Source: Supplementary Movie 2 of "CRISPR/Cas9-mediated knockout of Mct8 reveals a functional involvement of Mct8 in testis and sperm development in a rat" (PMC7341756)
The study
The authors used CRISPR/Cas9 to delete 10 base pairs in exon 1 of Slc16a2, the gene encoding Mct8, in Sprague-Dawley rats, and examined growth, serum hormones, testis and sperm in the males.

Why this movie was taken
It accompanies the computer-assisted semen analysis (CASA) of spermatozoa from rats at postnatal day 49. It shows spermatozoa from an Slc16a2-/- male. By the methods, sperm were released through a small cut in the caudal epididymis, diluted in warm M2 medium at 37 °C and loaded on a 2-chamber counting slide; images were taken with an Olympus BX50 microscope. There is a single panel, with bright spermatozoa on a dark background. No fluorescent marker is described, and the paper gives no meaning to the colours or to the large bright objects. Frame interval, duration and scale are not given.

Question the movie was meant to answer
How do spermatozoa from Slc16a2-/- rats move, and what share of them move?

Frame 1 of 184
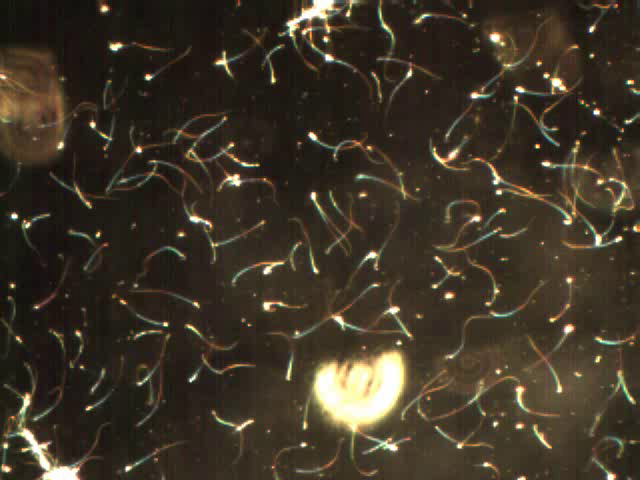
These are spermatozoa released from the cauda epididymis of a young Slc16a2-/- rat, which lacks working Mct8, a transporter that carries thyroid hormone across cell membranes. A rat sperm has a hooked head and a very long flagellum, whose mitochondria-wrapped midpiece leads into a principal piece. Dynein motors slide the axoneme's microtubules, and the resulting bends push the cell forward. Cauda sperm are stored quiescent; in other work, bicarbonate and calcium in warm medium raise cAMP and start the beat. Thyroid hormone mainly shapes the testis earlier, notably Sertoli cell maturation, so any motility defect could arise during sperm formation or epididymal maturation. At day 49, rats are only beginning to fill the cauda, so immaturity is a competing explanation.

The male has made flagellated sperm and delivered them to the cauda: scores of separate cells scatter light as slender tails, many ending in a bright point that is probably the head. The flagella lie straight, in shallow arcs or in tighter curves, and several cross or touch. Some bright points along tails could be retained cytoplasmic droplets, but overlapping cells would look similar. Sperm also gather around bright masses at the edges. A bent flagellum may be beating or stiff, so this frame cannot yet show what share moves.

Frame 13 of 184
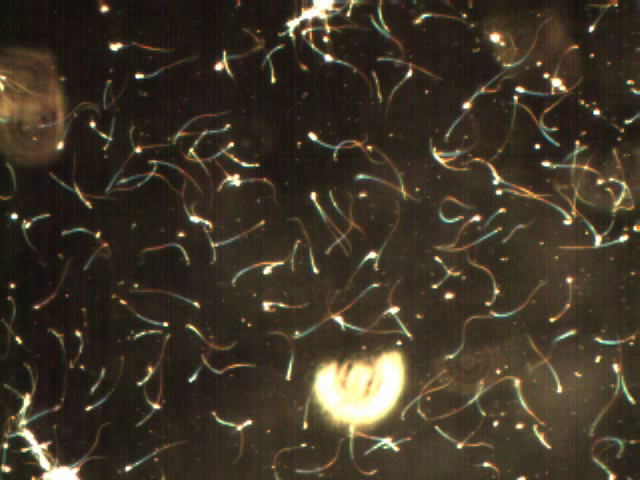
A minority of these Mct8-deficient sperm have working axonemes, but most of the flagella are not beating over this interval. Right of centre, one flagellum goes from an arch to a near-closed loop, opens out, then curls again. Its thick front, probably the midpiece with a small head at the tip, keeps one curve and swings through about a quarter turn, while the thinner rear does the bending. Such rebending needs dynein sliding that switches sides, so this cell has ATP and active motors; the curved front appears to steer it round on the spot. Among the still cells left of centre, two more arc-shaped sperm begin turning the same way, but more slowly. To the right of the large bright mass, another sperm swings its tail from a wide curve to a straighter line.

Around them, many cells keep both position and shape, including a strongly S-shaped flagellum, so a bend here often marks a stiff tail rather than a beat. With their neighbours fixed, the moving cells are not being carried by flow. The still cells may be unactivated, short of ATP, dead or stuck to the glass; these frames cannot separate those causes or link them to Mct8.

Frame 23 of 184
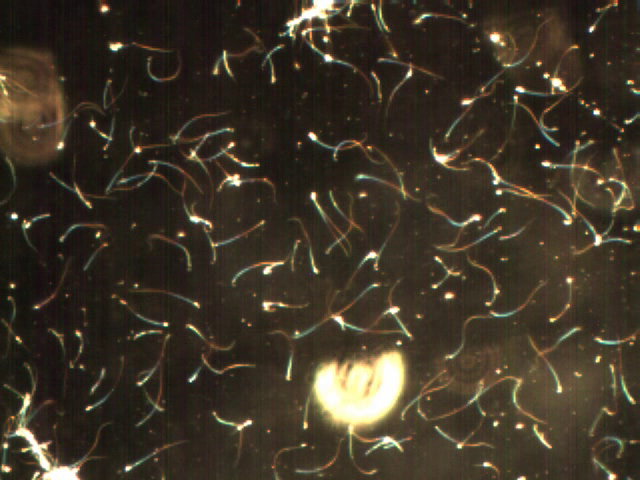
The same minority of axonemes keeps cycling, and right of centre the beat is turning the cell rather than only bending it. The looping flagellum opens into a hook, curls back almost into a ring, then extends into a shallow S, while its thick front keeps the same curve and swings farther round in the same direction, counterclockwise as imaged. The thin rear also bends the opposite way, so dynein is not active on one side only; a constant curve in the front is added to an alternating beat. In other work on mouse sperm, cells that do not roll about their long axis swim in circles or spin on a tether because of such asymmetry (PMC4354980), so I would not call this hyperactivation.

Toward the right margin, other tails also swing or fold, and below them a gently curved flagellum bends sharply. Left of the upper clump, a sperm that was nearly straight ten frames ago draws up into a C, so it is an active cell.

Most neighbours, including the long S-shaped tail, hold their shape through these beats. That persistence strengthens the case for inactive axonemes rather than a brief pause, though without a frame interval no beat frequency can be given.

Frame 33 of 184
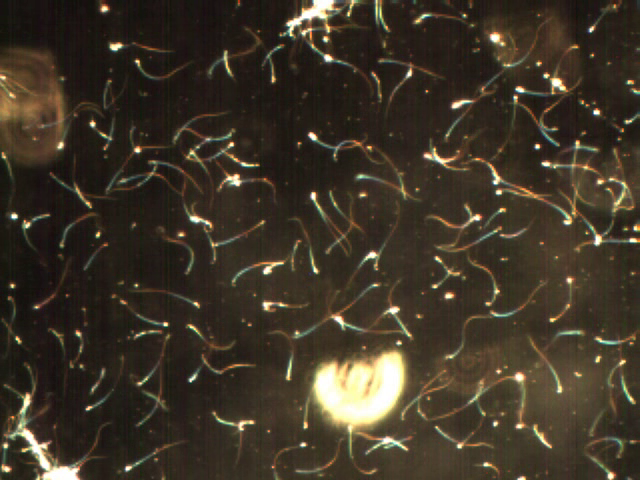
The beating sperm spend much of their work on bending and turning, with only small gains in ground. The looping cell right of centre runs another beat: its tail curls back into a hook, flattens out almost straight, then returns to a shallow S. Its thick front now points up past a fixed bright point, more than half a circle from where it began. That bright point belongs to a still neighbour with its own tail, so it is not this cell's head and need not be holding it.

Near the still arcs above, a sperm pushes its bright front out from behind them by about a sixth of a body length, and a second sperm beyond it brings its bright head forward as it pivots. The C-shaped sperm left of the upper clump opens into a shallow arc and shifts by less than a body length. Right of the large bright mass, a curved tail straightens.

About twenty cells among scores change shape or place, while most flagella remain fixed. One field cannot assign that low share to Mct8 loss rather than immaturity or handling.

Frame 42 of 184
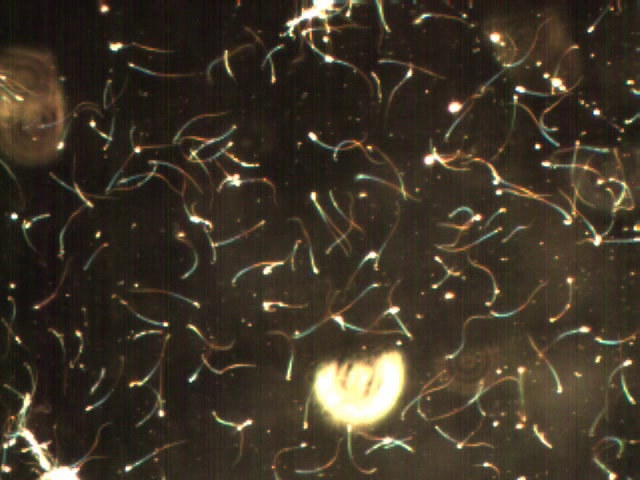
The looping sperm right of centre is still beating and still turning on the spot: its tail rises from a shallow S into a deep curve, briefly extends, then folds into a tight hook, while its thick front swings over the top of the circle. A flagellum that only snagged and flexed would keep returning to one heading; this one does not.

Above it, a sperm swings its tail, then its elongated bright end becomes a round spot and its tail fades. It has probably tilted or rolled toward the objective; rat sperm beat in three dimensions, so some movement is hidden here. The circling cell, by contrast, shows no such flash.

The active cell left of the upper clump straightens and its leading end moves away from the clump by about a tenth of a body length, which is slow progression at most. Among the still cells left of centre, the two slowly turning sperm carry their arcs a little farther round and several other tails rebend. Most sperm still hold their shape.

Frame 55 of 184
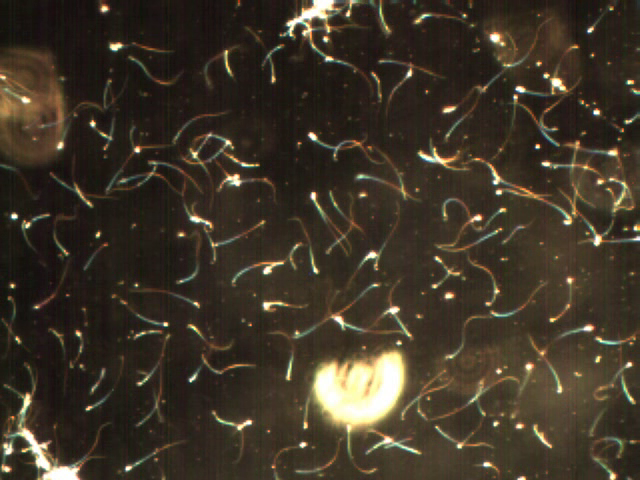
Right of centre, the looping sperm completes its first full turn: after curling into a hook, opening partly and hooking again, it lies almost as it did in the first frames, beside the same neighbours. Its tail curls tightly about every seven frames and the turn took a little over fifty, so roughly eight beats carry it once round. Its thick front keeps one curve throughout. A standing bend there plus an ordinary beat would explain a closed circle better than one-sided dynein firing along the whole tail.

At the upper right, two probable heads go from round spots to elongated shapes while advancing only slightly. This supports the earlier reading of tilting or rolling. Nearby, another sperm's bright end dips and rises as it slides a little toward the margin.

On the left, one tail recurves into a hook as its front creeps downward, and another changes its arc, confirming scattered activity there. Most flagella still hold their shape, so this sample shows low motility, with the cause unresolved.

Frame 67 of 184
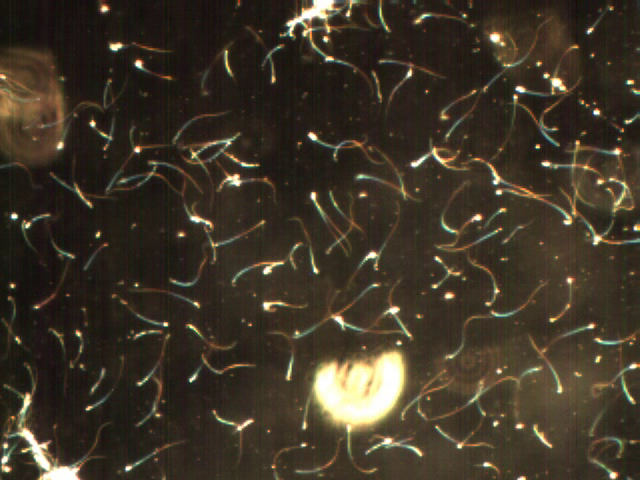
The active axonemes keep cycling, and cells differ in whether the work turns them or moves them on. Right of centre, the looping sperm starts its second turn: it closes its hook, curls almost into a ring, then flings its thin rear away from the loop while the thick front swings round. The cell is not held at its neighbour's bright point, so its lack of progress comes from its circular path, though light contact with the glass remains possible.

Above it, another sperm folds its bright front end into a hook, holds it, then straightens, and its leading end lies about a seventh of a body length farther out than at the start. This is flexion near the head or midpiece with a small forward gain. At the upper left, a curved sperm straightens as a bright head appears, probably rolling into view. Below it, a third sperm's front continues creeping downward. The two slow circling cells left of centre carry their arcs farther round. Most other flagella hold their shape, so low motility persists without identifying its cause.

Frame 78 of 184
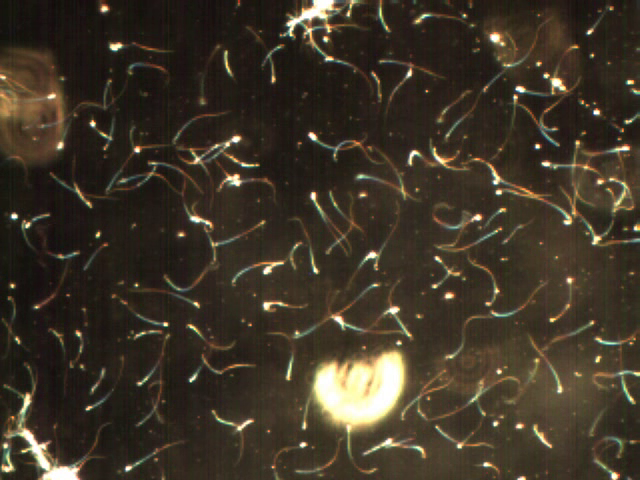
The active axonemes are switching bend direction, and several of these Mct8-deficient sperm make slow headway. Right of centre, the looping flagellum curls almost into a ring, opens through a shallow S, then curls again about seven frames later with its front turned farther round the same circle. That recurrence matches the beat seen before, although the missing frame interval prevents conversion to a beat frequency.

Above it, the sperm with the bright hooked front flexes that end one way, then reverses into the opposite arch while the cell stays nearly in place. Its motors may be alternating between sides of the axoneme, or the cell may have rolled about its long axis, which would flip a fixed bend.

Near the right margin, a sperm with a nearly straight tail slides about a tenth of a body length toward the edge, and on the left another's front creeps downward by a similar amount. Right of the large bright mass, another tail's end pivots steeply. At the upper left, the recently revealed head dims as its flagellum arches, supporting rolling through focus. Most neighbours, including the long S-shaped tail, remain unchanged.

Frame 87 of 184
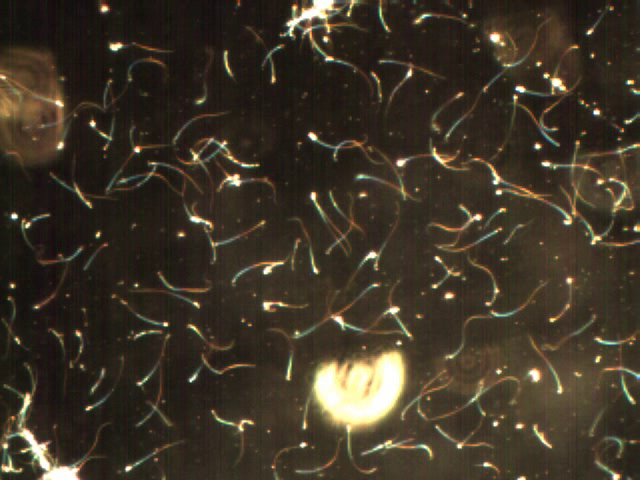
The active axonemes keep rebending, and at least one now appears to pause between bends. The sperm with the hooked front unfolds quickly, throwing its bright end outward, then holds a shallow arc for the rest of the interval. Its head gains a fraction of a body length while the rear barely follows, so this step is mostly extension, though the cell's front is now roughly half a body length beyond the still arcs it emerged from. A stalled dynein cycle or a brief contact could explain the hold.

Near the right margin, a straight-tailed sperm keeps sliding along its own axis until its head reaches the edge of the field, so it is swimming progressively.

Right of centre, the looping flagellum extends, curls back into a near-ring and opens into an S, again taking about six or seven frames as it turns.

Right of the large bright mass, a faint flagellum brightens and shortens to a compact spot, probably as the cell tilts end-on; its apparent shortening need not be a bend. Left of centre, a few tails fold or swing. The long S-shaped tail and most others stay fixed, so the motile share still looks low.

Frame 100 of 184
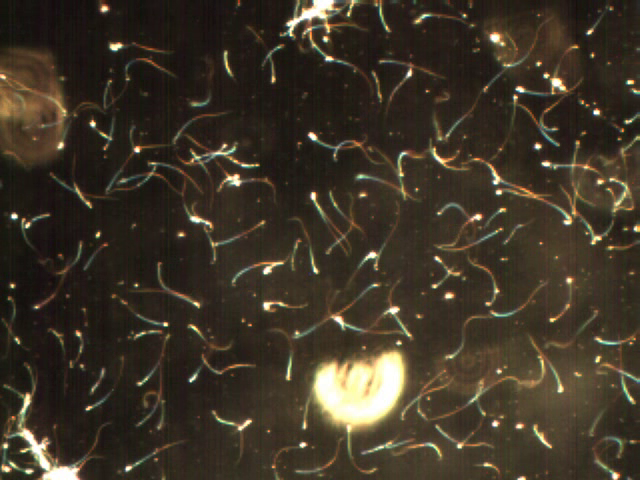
The paused axoneme near the centre-right restarts, so its hold was temporary, and a firmly stuck head is now unlikely. Its front first swells into a bright round spot, probably by tilting toward the objective, then reappears lengthwise and folds down into a hook over about nine frames. The rear hardly travels, but the head now points along a new heading, so this out-of-plane bend acts as a turn. In other work, mouse sperm that roll only now and then change direction abruptly (PMC4354980); that may be happening here.

Right of the large bright mass, the compact spot lengthens within a few frames into a curved flagellum, supporting the end-on reading: that cell had turned, not shortened.

The looping sperm curls nearly into a ring, opens, and re-hooks as its front swings over the top of its circle a second time, still without headway. Several left-side tails also arch or rotate, including the two slow circling cells, and a sperm beside the lower-left clump is bent into a small coil. The long S-shaped tail and most neighbours stay fixed, so motility remains low.

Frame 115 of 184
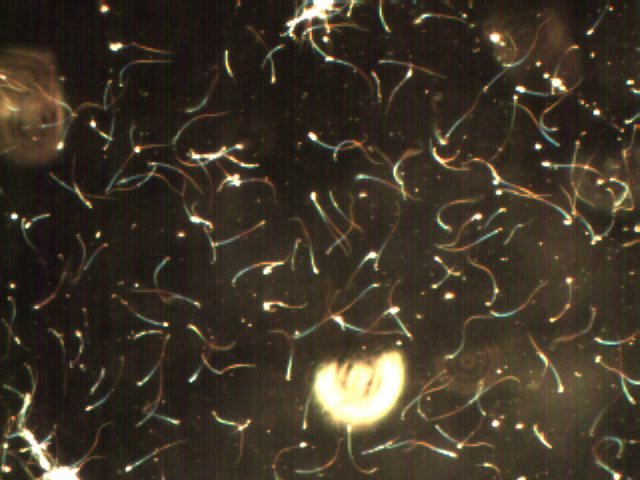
Active axonemes on the left are bending in and out of the focal plane while inching their cells forward. Beside the blurred object at the left edge, one sperm's end flares bright, dims, and flares again about seven frames later as it emerges by about a sixth of a body length. Nearby, a J-shaped sperm straightens, shows a bright head as it tilts, then curves back the same way, slightly nearer the arched still cell below it. The return suggests rocking with the beat. Above them, an arched sperm unfolds and then hooks again.

Near the lower-left clump, the coiled tail is gone and an extended one lies just below. If it is the same cell, the coil was a reversible bend, not a fixed tail defect. Below the large bright mass, a hook-fronted sperm slides about a fifth of a body length away from two still cells.

The looping sperm finishes its second turn, curling about every seven frames as before. Right of the large bright mass, a few other tails straighten or swing. Most flagella still hold their shape.

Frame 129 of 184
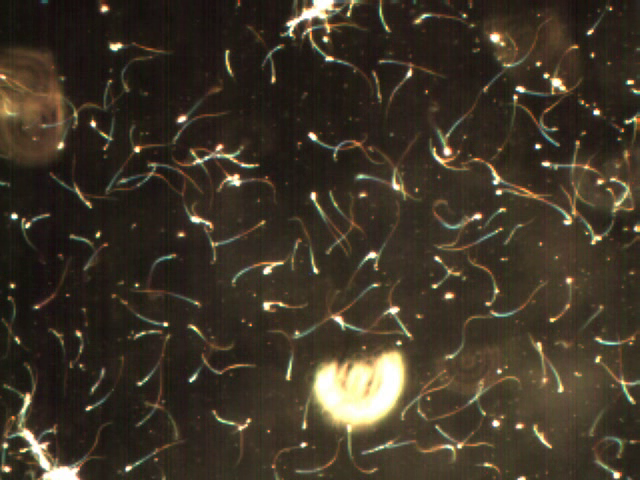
Active and inactive axonemes lie side by side among these Mct8-deficient sperm, so motility differs cell by cell rather than by patch of medium. In the small tangle left of the upper centre, one sperm repeatedly swings and folds its bright end while the cells crossing it barely move. Those still cells share the same medium, which points toward differences in maturation, energy supply, membrane damage or sticking, though the movie cannot choose among them.

Just above the tangle, a curved sperm keeps nearly the same shape for about nine frames, then straightens as a bright head flashes at its lower end. It is probably the J-shaped sperm described earlier. Its head now touches the arched still cell, about a sixth of a body length farther on, so its intermittent tilting accompanies slow forward movement.

Nearer the centre, another flagellum opens from a C, returns to it about seven frames later, then stays straighter. The looping sperm curls, opens and re-hooks while turning through its third circle. Most neighbours, including the long S-shaped tail, remain fixed.

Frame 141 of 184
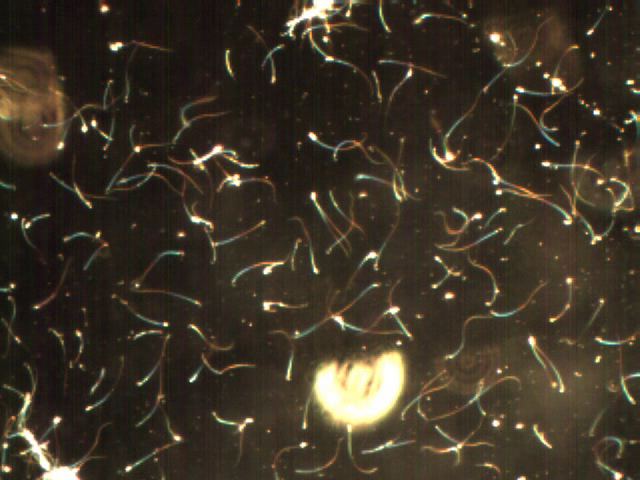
The active axonemes move their cells in different ways: some edge forward, others only turn. Above the tangle, the sperm whose bright head had just tilted into view loses that bright end within about two frames and bends back into a J with its head against the arched still cell. That favours rocking over a lasting roll. Higher up, another flagellum straightens, curves into a C, holds it for several frames, then straightens again about ten frames after it began, while the bright end in the tangle folds and opens faster.

Farther down the left side, an arc-shaped flagellum opens over about twelve frames as its front end moves clockwise by a fraction of a body length. The front keeps its curve, and the faint rear straightens behind it, so this is part of its slow circle. The other slow cell turns counterclockwise and comes back to about its starting heading, closing its first circle.

The looping sperm curls nearly into a ring, opens and re-hooks. Most flagella, including the long S-shaped one, still hold their shape, with no evidence that Mct8 loss itself is responsible.

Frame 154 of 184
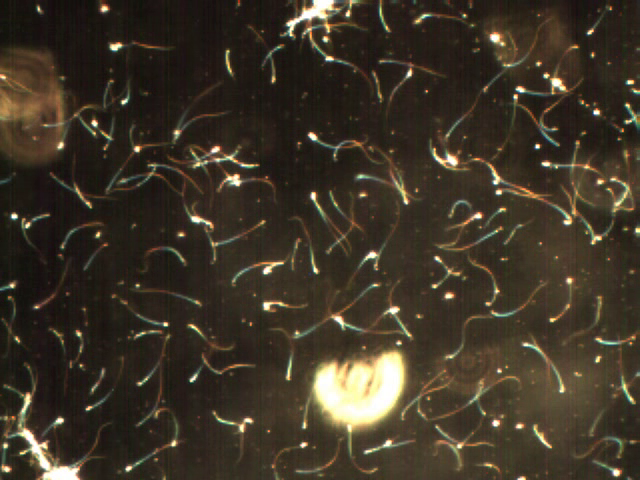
Active axonemes on the left keep turning or edging their cells along, one small step at a time. The arc-shaped sperm on the lower left draws its rear away from a neighbouring bright point as its front moves on clockwise, and by about frame 148 it is back at its first heading. Its slow opening and arching are therefore phases of one circular path, a full turn costing it nearly three times as many frames as the looping cell right of centre.

Above the tangle, the J-shaped sperm's bright end flares for a few frames, fades, then partly returns, again suggesting out-of-plane rocking. Beside the blurred object, a sperm that came out from under it slides past a still bright point by about a seventh of a body length. Within the tangle, a thick bright bundle opens into separate, thinner tails. That brightness was probably overlapping or tilted cells rather than an abnormal flagellum.

Right of centre, the looping sperm ends in a compact hook without headway. Most flagella, including the long S-shaped one, remain fixed, so the motile share still looks low.

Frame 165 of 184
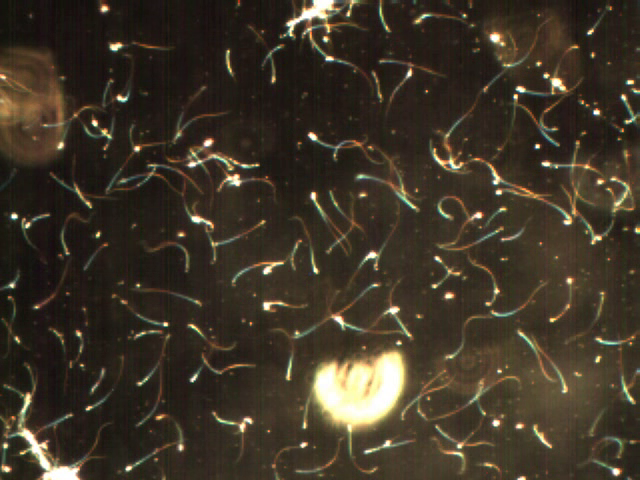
The two lower-left circling sperm beat mainly toward the far end of the tail, and that thrust carries them round rather than along. In both, the better-defined front arc keeps nearly the same shape while the faint rear swings from side to side. One rear end curls toward its neighbouring bright point, draws back, and curls again about five frames later. Each leading end moves by a fraction of a body length along its arc, one clockwise and the other counterclockwise. A bend travelling rearward behind a stiff, curved front would produce this. The opposite senses could mean the two cells lie on opposite faces of their flattened heads; in mouse sperm, which cheek faces the viewer sets the direction of circling (PMC4354980).

Higher up, the J-shaped sperm's bright end flares, dims, then hooks and brightens again, consistent with continued rocking through focus. The tangle's tails bunch into a bright bundle again, supporting overlap.

Right of centre, the looping sperm, now past its third full turn, opens and re-curls as before. The long S-shaped tail and most others remain fixed, so motility still looks sparse.

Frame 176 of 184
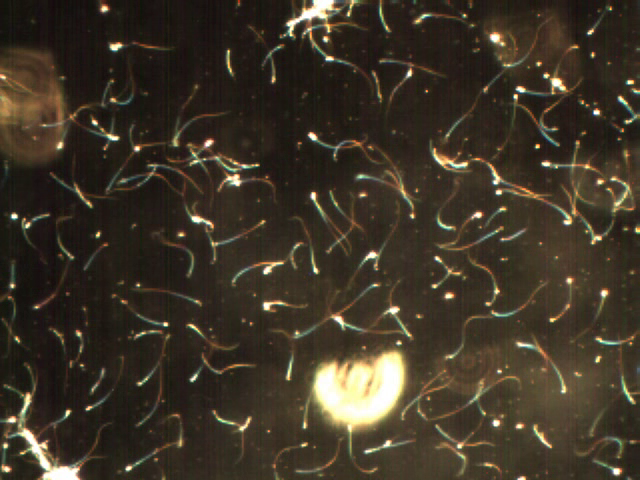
The two lower-left sperm keep moving along their arcs while their rear tails beat, so these Mct8-deficient cells convert bending into slow circling. Their front arcs hold shape as the faint rear ends curl and extend, and both leading ends advance a little farther round. Each cell has already made one full circle, so this advance will not by itself carry it away; tail thrust is present but steered into a closed path.

Beside the blurred object at the left edge, a looped flagellum opens into a straight line by about frame 171 and stays straight, its end brightening. Its head has now travelled more than a body length out from under that object, so this cell is swimming, and the straightening is one phase of its beat or a turn side-on. The J-shaped sperm near the tangle brightens again with its head still beside the arched cell.

Right of centre, the looping sperm opens, re-curls and opens again in place. The long S-shaped tail and most others remain fixed, so the progressive share still looks small, though it is not zero.

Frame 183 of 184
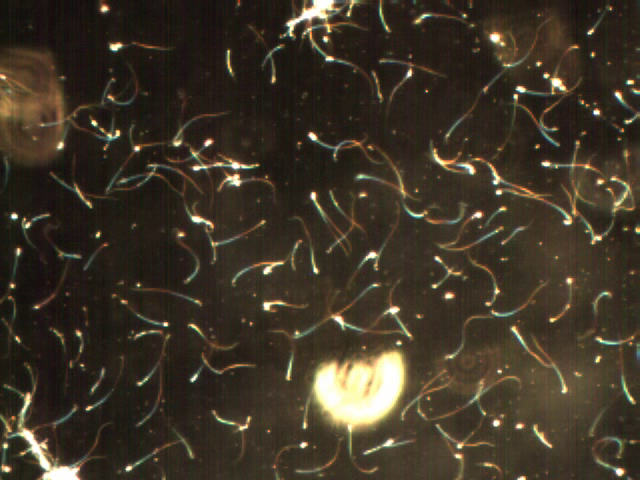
The Mct8-deficient sperm end the movie much as they began: a minority beat, some circling in place and others edging forward. Right of centre, the looping sperm, more than three turns on, curls nearly into a ring, opens, folds into a narrow loop about three frames later, then opens into a wide U. That last interval is short for a cell that usually curls about every seven frames; some steps in this recording repeat or jump, so the timing may not be even. At the end the sperm that had hooked its front near the still arcs arrives beside it, its head touching the loop after a curved path of more than a body length.

Farther right, a straight-tailed sperm flexes its front, straightens for about a frame, then bends into a hook that lasts to the end. Below it, another swings its bright front through a hook and extends.

Both lower-left circling sperm turn a little farther. Most flagella, including the long S-shaped tail, never visibly beat. This sample therefore shows sparse motility with slow or circular progress; attributing it to Mct8 loss requires wild-type and CASA comparison.

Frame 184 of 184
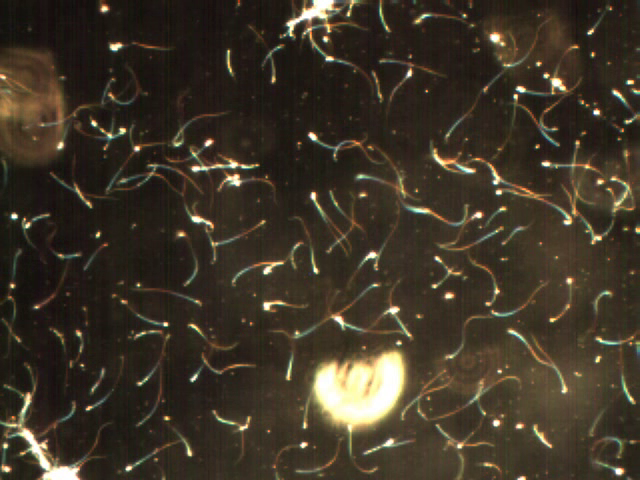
Within a single frame step, a few Mct8-deficient axonemes change their bends visibly, so faster beats may be undersampled. Right of centre, two sperm now overlap: the newly arrived cell's thick front unbends from a sagging arc to a nearly straight, brighter line and runs into the thin rear of the looping sperm. The looping cell's own thick front is the upturned end on the far side, which barely moves, while its rear straightens toward the newcomer. Together they look like one long shallow wave, but it is two axonemes meeting by chance or by contact, not one flagellum extending.

Just above, another sperm's bright hooked front flattens and dims, by unbending, tilting or both. To the right of the large bright mass, a third sperm's front bends slightly. On the left, a bright head above the tangle fades while its tail stays, probably as the cell tilts.

Most flagella, including the long S-shaped tail, are unchanged. One step cannot revise the motile share, which still looks low and whose cause remains unresolved.

